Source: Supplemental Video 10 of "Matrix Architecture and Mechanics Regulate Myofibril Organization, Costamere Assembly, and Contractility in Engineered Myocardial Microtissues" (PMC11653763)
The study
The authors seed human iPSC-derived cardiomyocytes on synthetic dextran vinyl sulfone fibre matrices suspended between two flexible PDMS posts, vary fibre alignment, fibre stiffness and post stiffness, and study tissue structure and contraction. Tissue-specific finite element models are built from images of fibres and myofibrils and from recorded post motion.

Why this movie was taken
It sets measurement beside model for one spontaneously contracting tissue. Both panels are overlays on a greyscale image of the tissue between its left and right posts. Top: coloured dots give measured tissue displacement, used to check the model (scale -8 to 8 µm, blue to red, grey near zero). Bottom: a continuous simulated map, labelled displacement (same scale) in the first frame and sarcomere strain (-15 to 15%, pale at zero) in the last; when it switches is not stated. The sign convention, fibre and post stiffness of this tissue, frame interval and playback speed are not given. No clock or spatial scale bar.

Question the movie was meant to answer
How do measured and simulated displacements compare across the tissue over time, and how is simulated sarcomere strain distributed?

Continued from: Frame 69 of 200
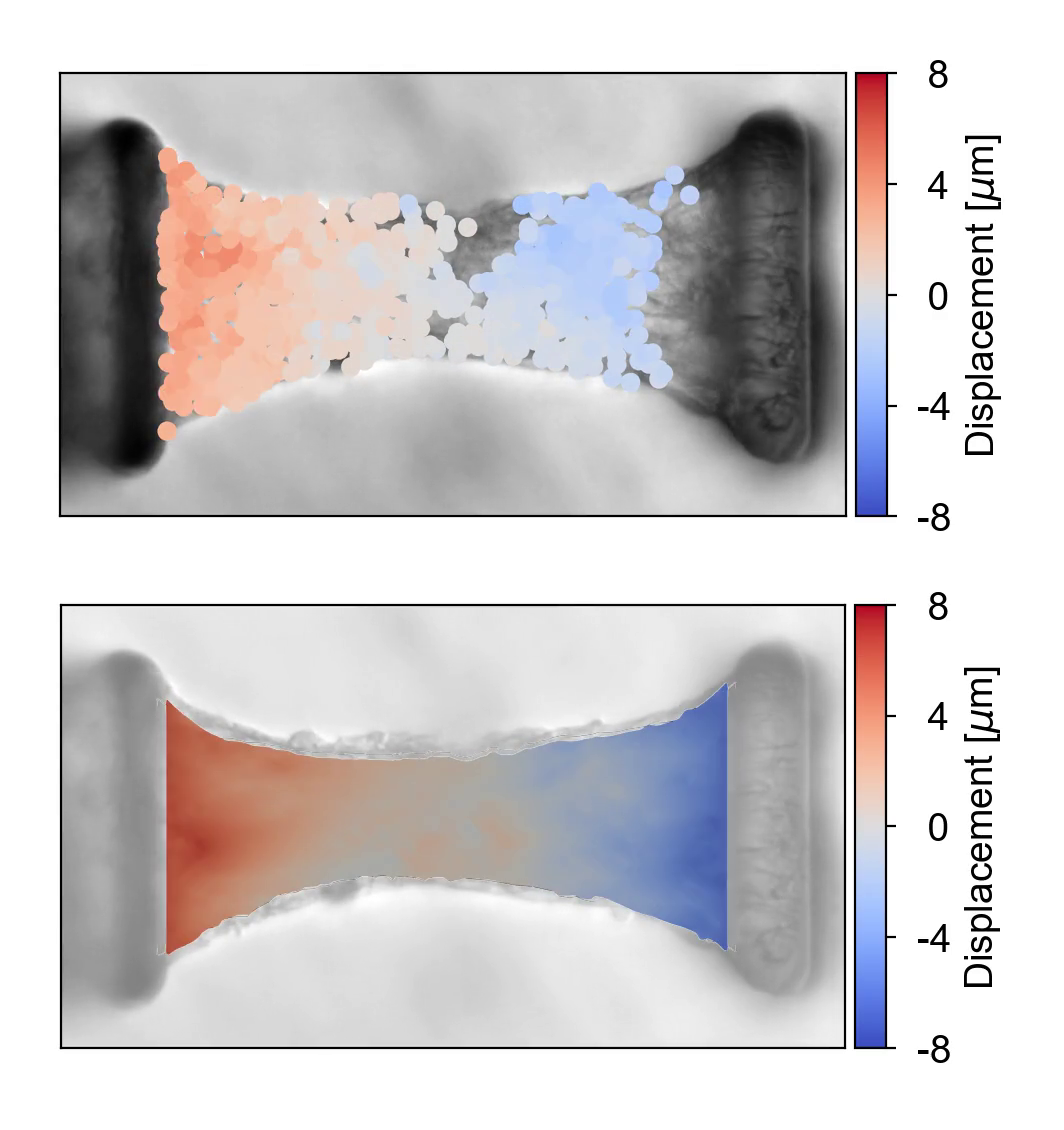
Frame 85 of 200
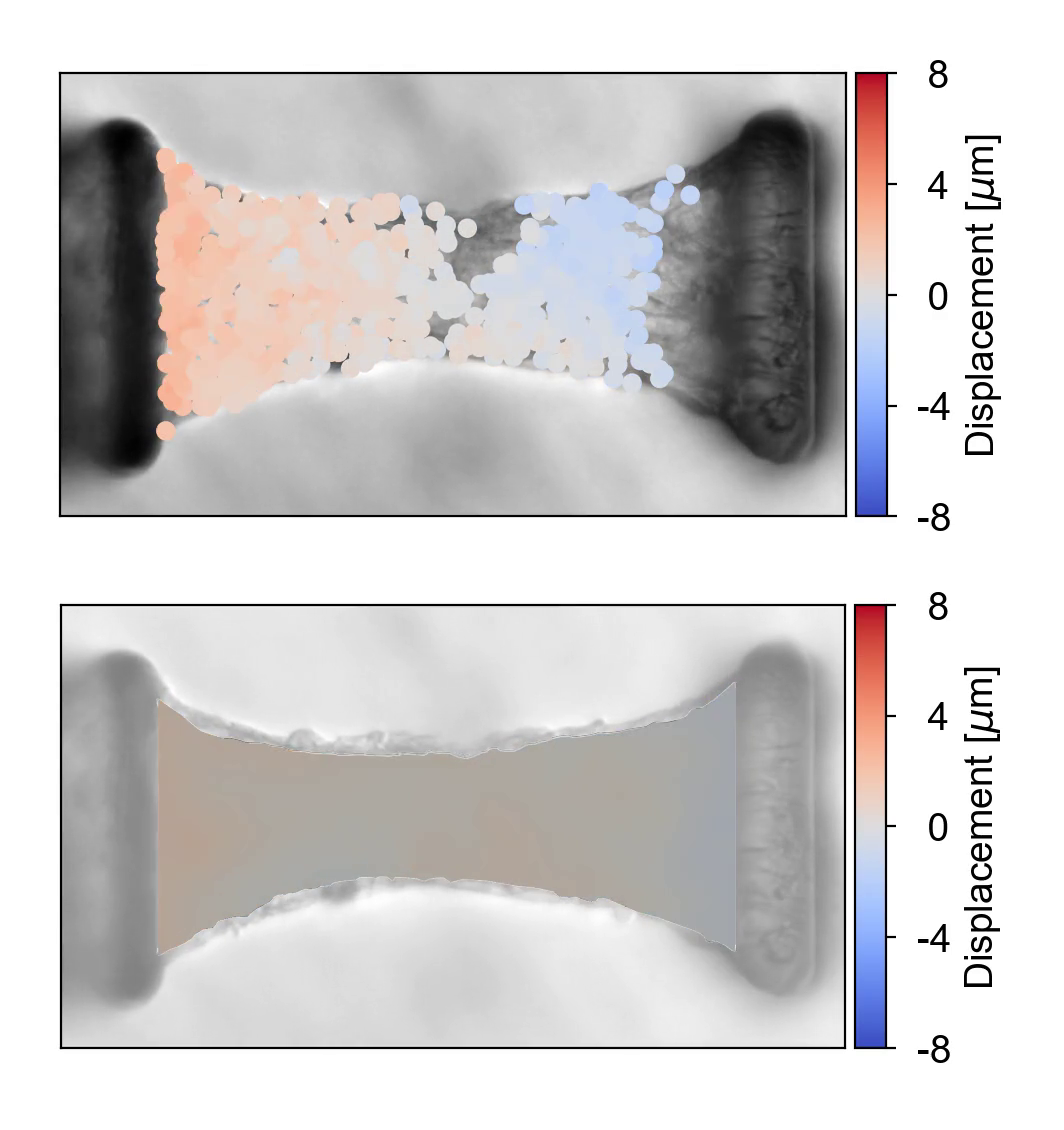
The cardiomyocytes pass peak force and begin relaxing, probably as calcium removal lets cross-bridges detach and the bent posts pull the tissue back out. Measured displacement near the left post plateaus at about 5-5.5 µm around frames 77-80, then drops to 2-2.5 µm by 85, mostly in the last four frames. The model peaks near 7 µm around frames 73-76 and is almost flat by 85, so its lead persists. The match to the first beat is again consistent with replay.

Relaxation does not simply reverse contraction. During the rise, measured motion peaked just inside the left post; by 80 the strip at the post edge has nearly caught up, and by 85 it moves most while tissue toward mid-span stays near 1 µm. Cells in that strip, stretched early, probably regain length as their stronger neighbours let go, so some length change is internal.

The small leftward-moving cluster fades with the beat, which makes real local unevenness more plausible than drifting tracking error.

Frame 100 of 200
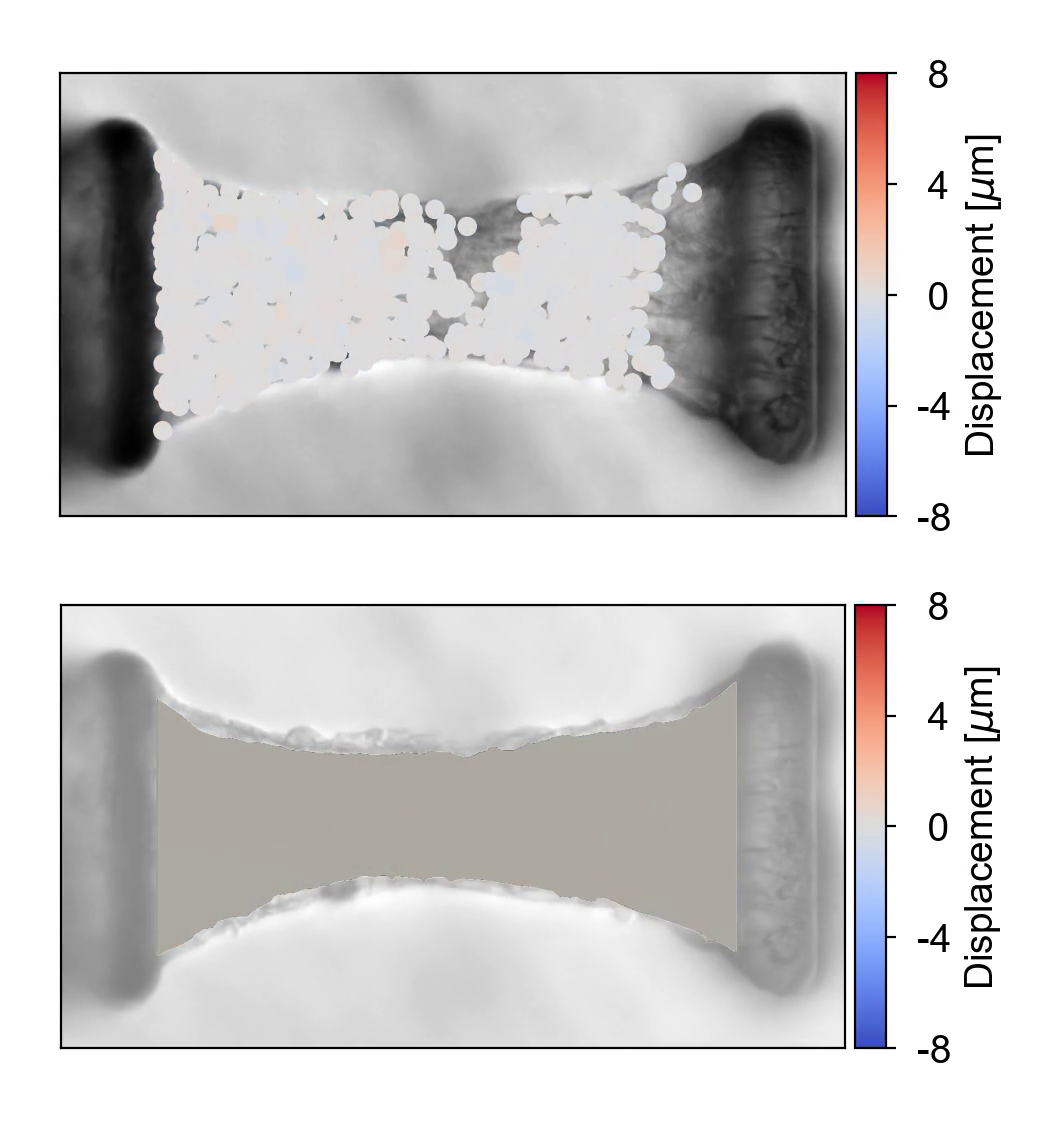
The cardiomyocytes complete relaxation and the tissue settles back to resting length, probably as the last cross-bridges detach and the posts straighten. Measured motion near the left post falls from 2-2.5 µm to about 1 µm by frame 87 and below 0.5 µm by 90, and is close to zero by 93. The right side recovers alongside it. The model is almost flat by 87, so it still finishes first.

The end strip regains length before the interior does. By frames 87-90 its extra displacement is gone and much of the left half shares a similar small offset, so the remaining shortening lies closer to mid-span. This agrees with the internal length exchange suggested at frame 85, though the late differences approach tracking noise.

From 93 to 100, isolated residuals of both signs stay fixed while the tissue is quiet, including a leftward one within the left half. They recur largely at the same points as before frame 53. A second, independent beat would hardly repeat such errors point by point, so these frames almost certainly replay the first beat.

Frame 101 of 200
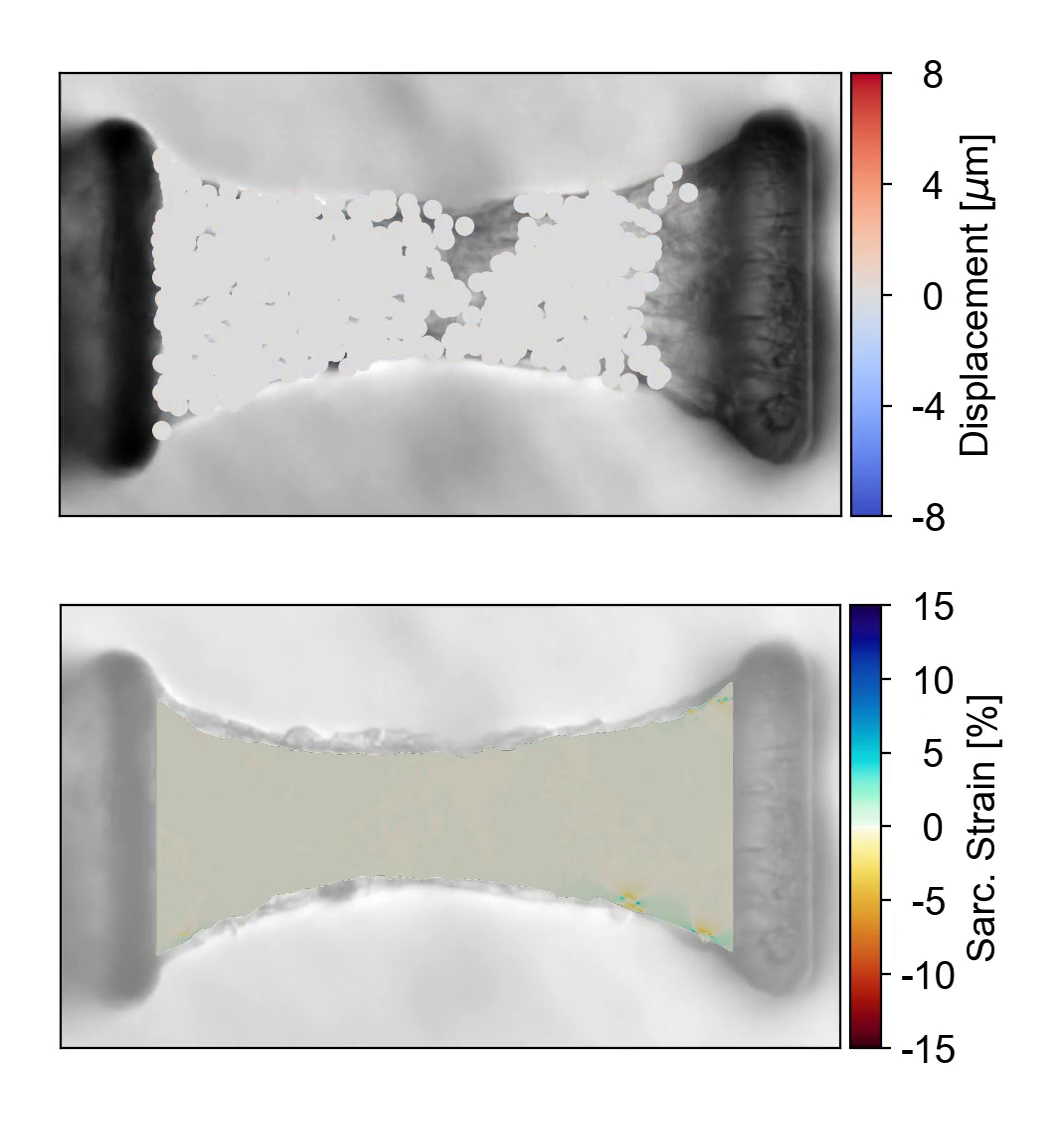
The tissue is at rest and no new contraction has begun. What changes is the question put to the model: it now reports sarcomere strain, the fractional length change along the myofibrils, instead of how far tissue moves. By the usual convention, not stated here, negative means shortening. This should show whether mid-span cells, which barely move, shorten or only hold tension.

Simulated sarcomeres are near zero strain almost everywhere, as expected before activation. The exceptions lie at the free edges near the right post, mainly the lower one: a faint positive band with spots of roughly 3-4% of both signs. Because strain is a gradient, such spots can exist where displacement looks flat. Resting load could contribute, but opposite signs side by side at an irregular edge suggest a local model artefact.

Tracking residuals vanish together again, exactly 50 frames after the last reset, which again fits replay.

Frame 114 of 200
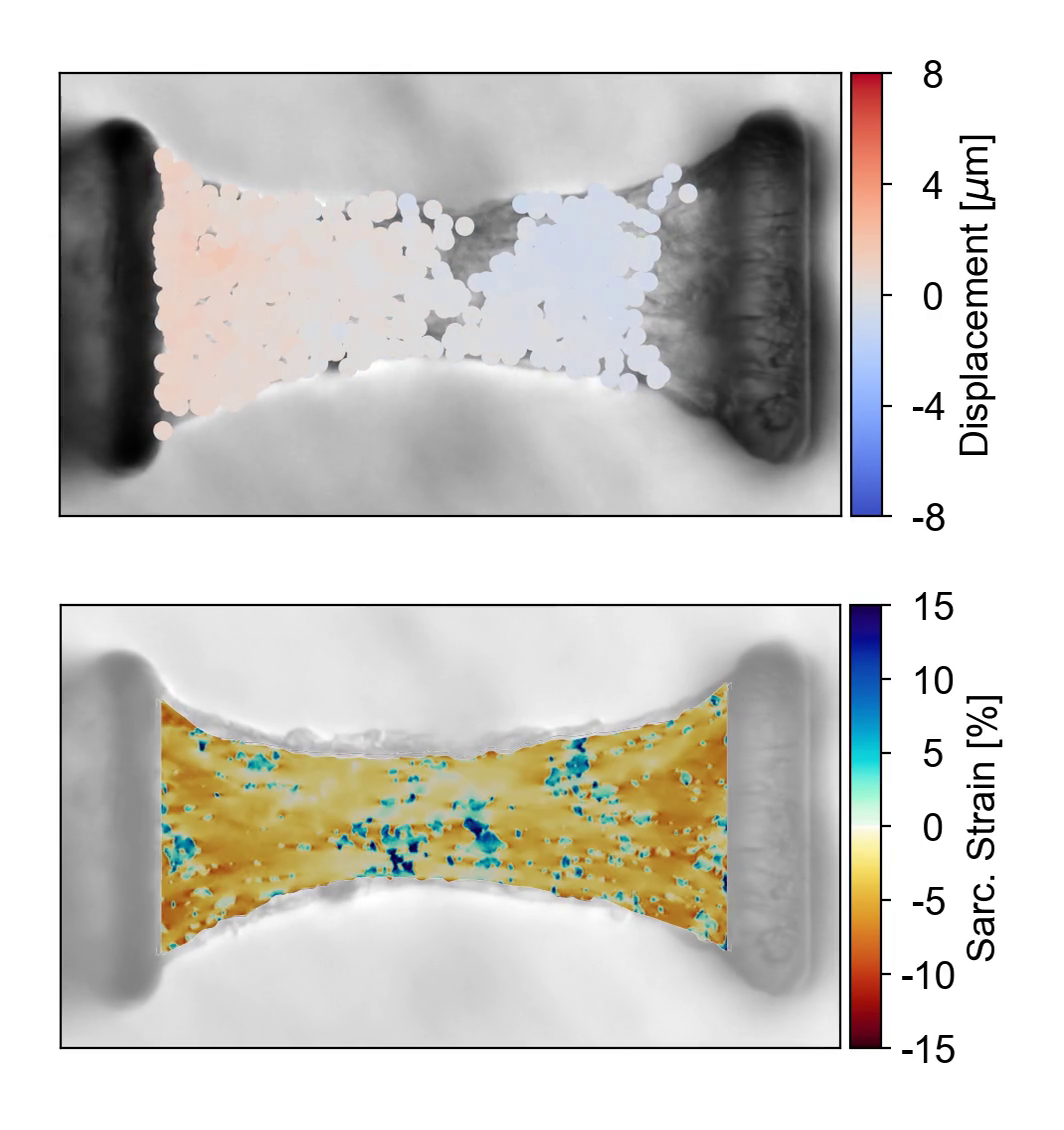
The cardiomyocytes begin another shortening, and the strain map now answers the mid-span question: most simulated sarcomeres there shorten too, by roughly 1-2% and up to about 4% in streaks, against about 3-5% near the posts. Frame 69's nearly isometric middle therefore needs refining. In the model, shortening and stretched sites lie side by side, so their length changes partly cancel and displacement stays flat.

The stretched patches cluster in the lower half around mid-span, near the upper edge further right, and just inside the left post's lower half, with smaller spots scattered throughout. The patch at the left post helps explain why simulated displacement peaked slightly inside that post. They appear with the shortening by frame 109 and intensify in place, some beyond 10% by 114, as expected if stronger neighbours pull on weak regions. The model probably has few or poorly aligned myofibrils there, so "sarcomere strain" may partly describe passive material.

The simulated tissue is clearly active by 110, while measured motion is faint at 112 and reaches about 1 µm at the left by 114, repeating earlier onsets. Those points do not directly verify the local stretches.

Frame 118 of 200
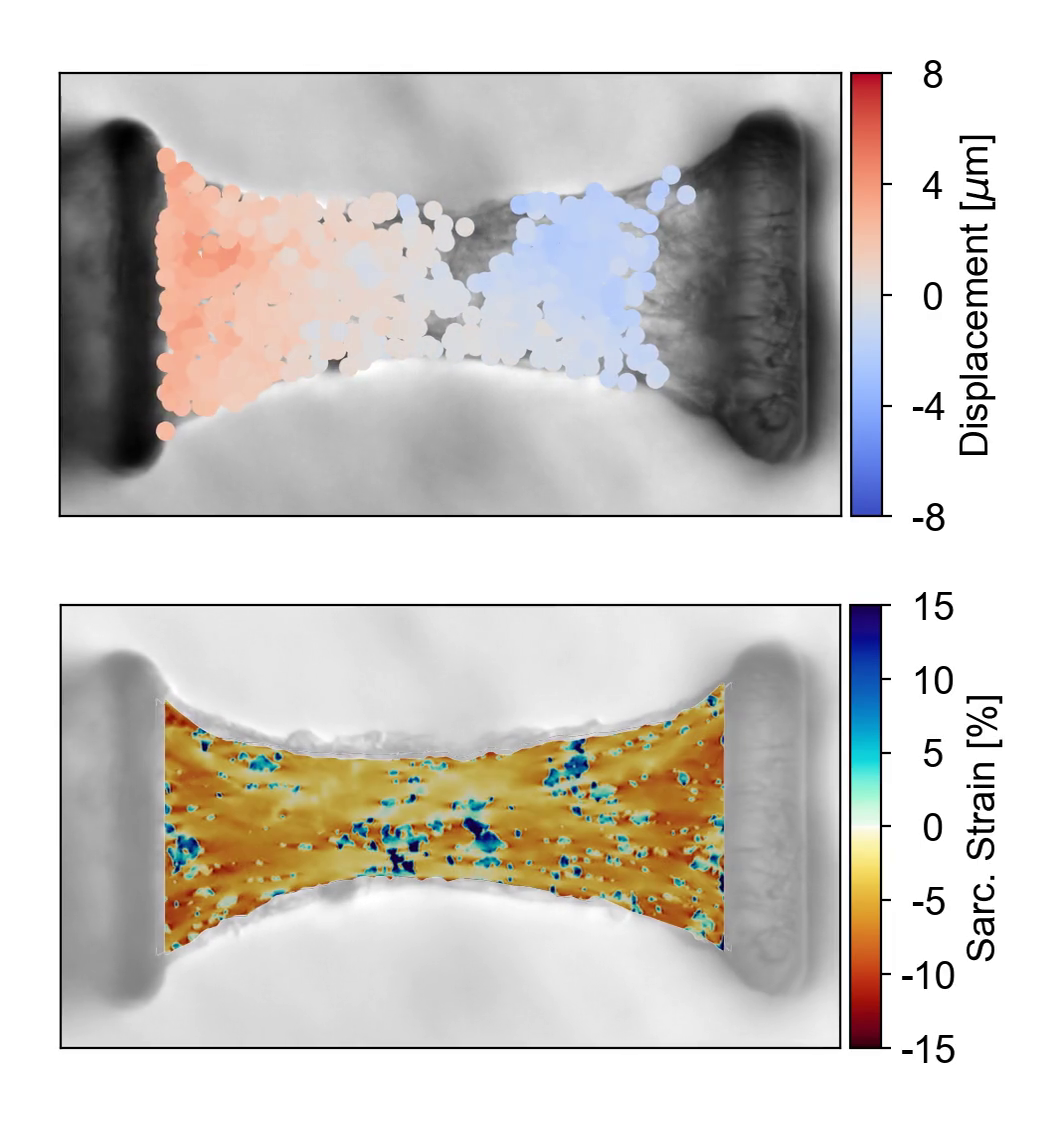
The cardiomyocytes keep building force, and simulated sarcomeres shorten further almost everywhere. Most of mid-span deepens to roughly 2-4%, while tissue near both posts reaches about 5-7%, and up to 9% toward the post edges and corners. Tissue shape may explain part of this contrast. When inertia is negligible, every cross-section carries the same total force, so the narrow waist bears more load per area and its sarcomeres probably shorten less than those in the broad ends. Local myofibril density and alignment could also contribute.

Stretched patches hold their positions while their cores deepen toward the top of the scale. That fits weak or poorly aligned regions being passively pulled, rather than cells activating late.

Measured tissue beside the left post moves from about 1 to 3 µm, with about 3.5 µm just inside it, and the right reaches nearly 2 µm the other way. The small leftward cluster returns in place, but if the beat is replayed this adds no independent evidence.

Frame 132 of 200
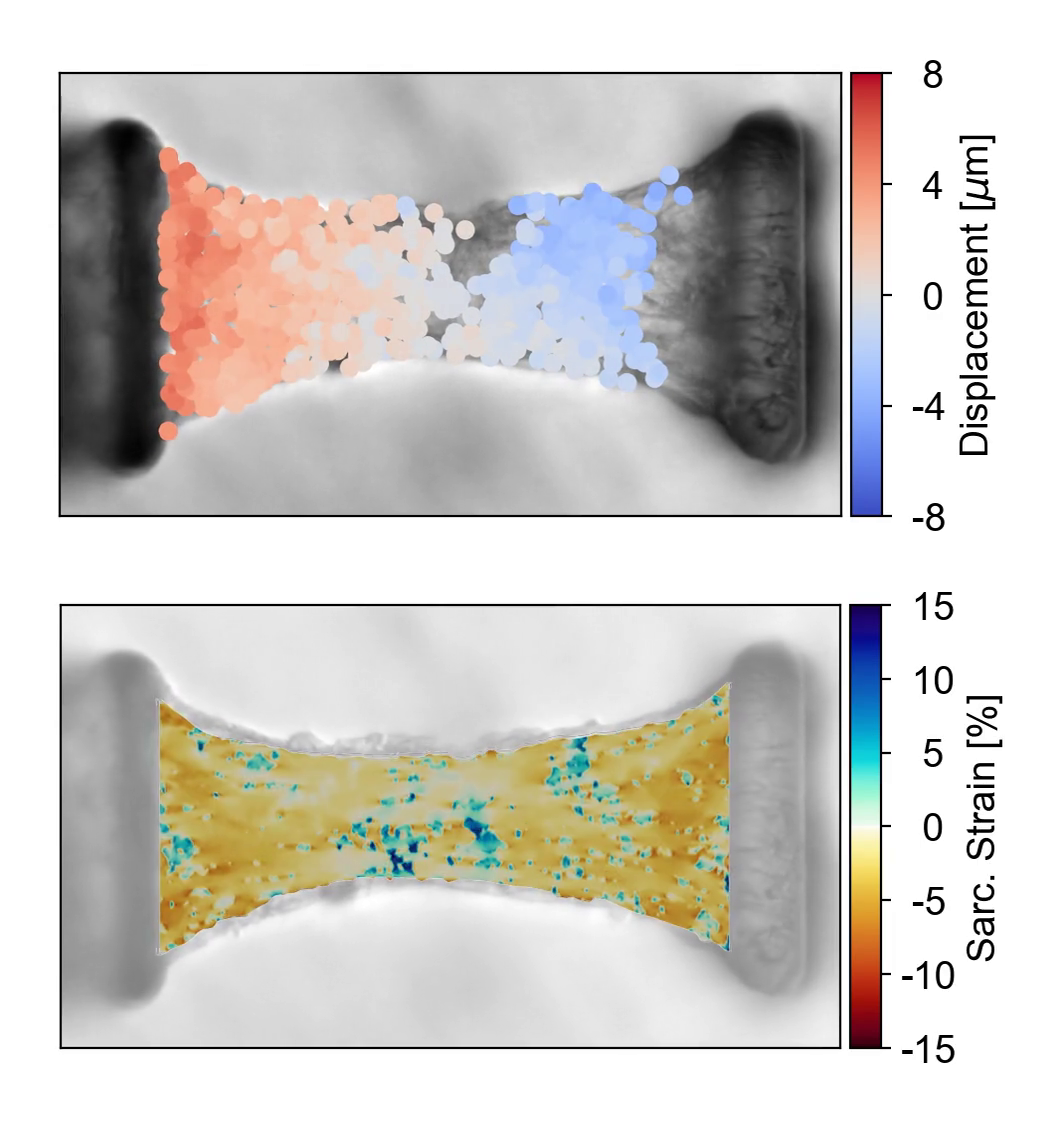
The cardiomyocytes reach peak force and start to relax, probably as falling calcium lets cross-bridges detach. Simulated sarcomeres shorten most around frames 122-126, by roughly 2-5% at mid-span and 6-8% near the posts, with streaks reaching about 8% and 10%. They ease slightly by 127, then lengthen quickly: by 132 mid-span is at about 1% and the ends at about 3%.

The stretched patches unload together with their shortening surroundings. Their cores reach the top of the scale, so peak stretch cannot be read, and by 132 most are nearer 3-8%, deepest at the lower mid-span edge. None switches to shortening as its neighbours let go, as late-activated cells might. This strengthens the view that, in the model, they are weak or poorly aligned regions pulled passively. Real sarcomeres may differ: in single iPSC-derived cardiomyocytes, sudden overextensions were mostly late in contraction and not confined to structurally weak sarcomeres [PMC13574337].

Measured tissue beside the left post plateaus near 5-5.5 µm around 127-130 and has fallen only about 15% by 132, so the model still leads. Strain and measured displacement in the same frame therefore belong to different phases of the beat.

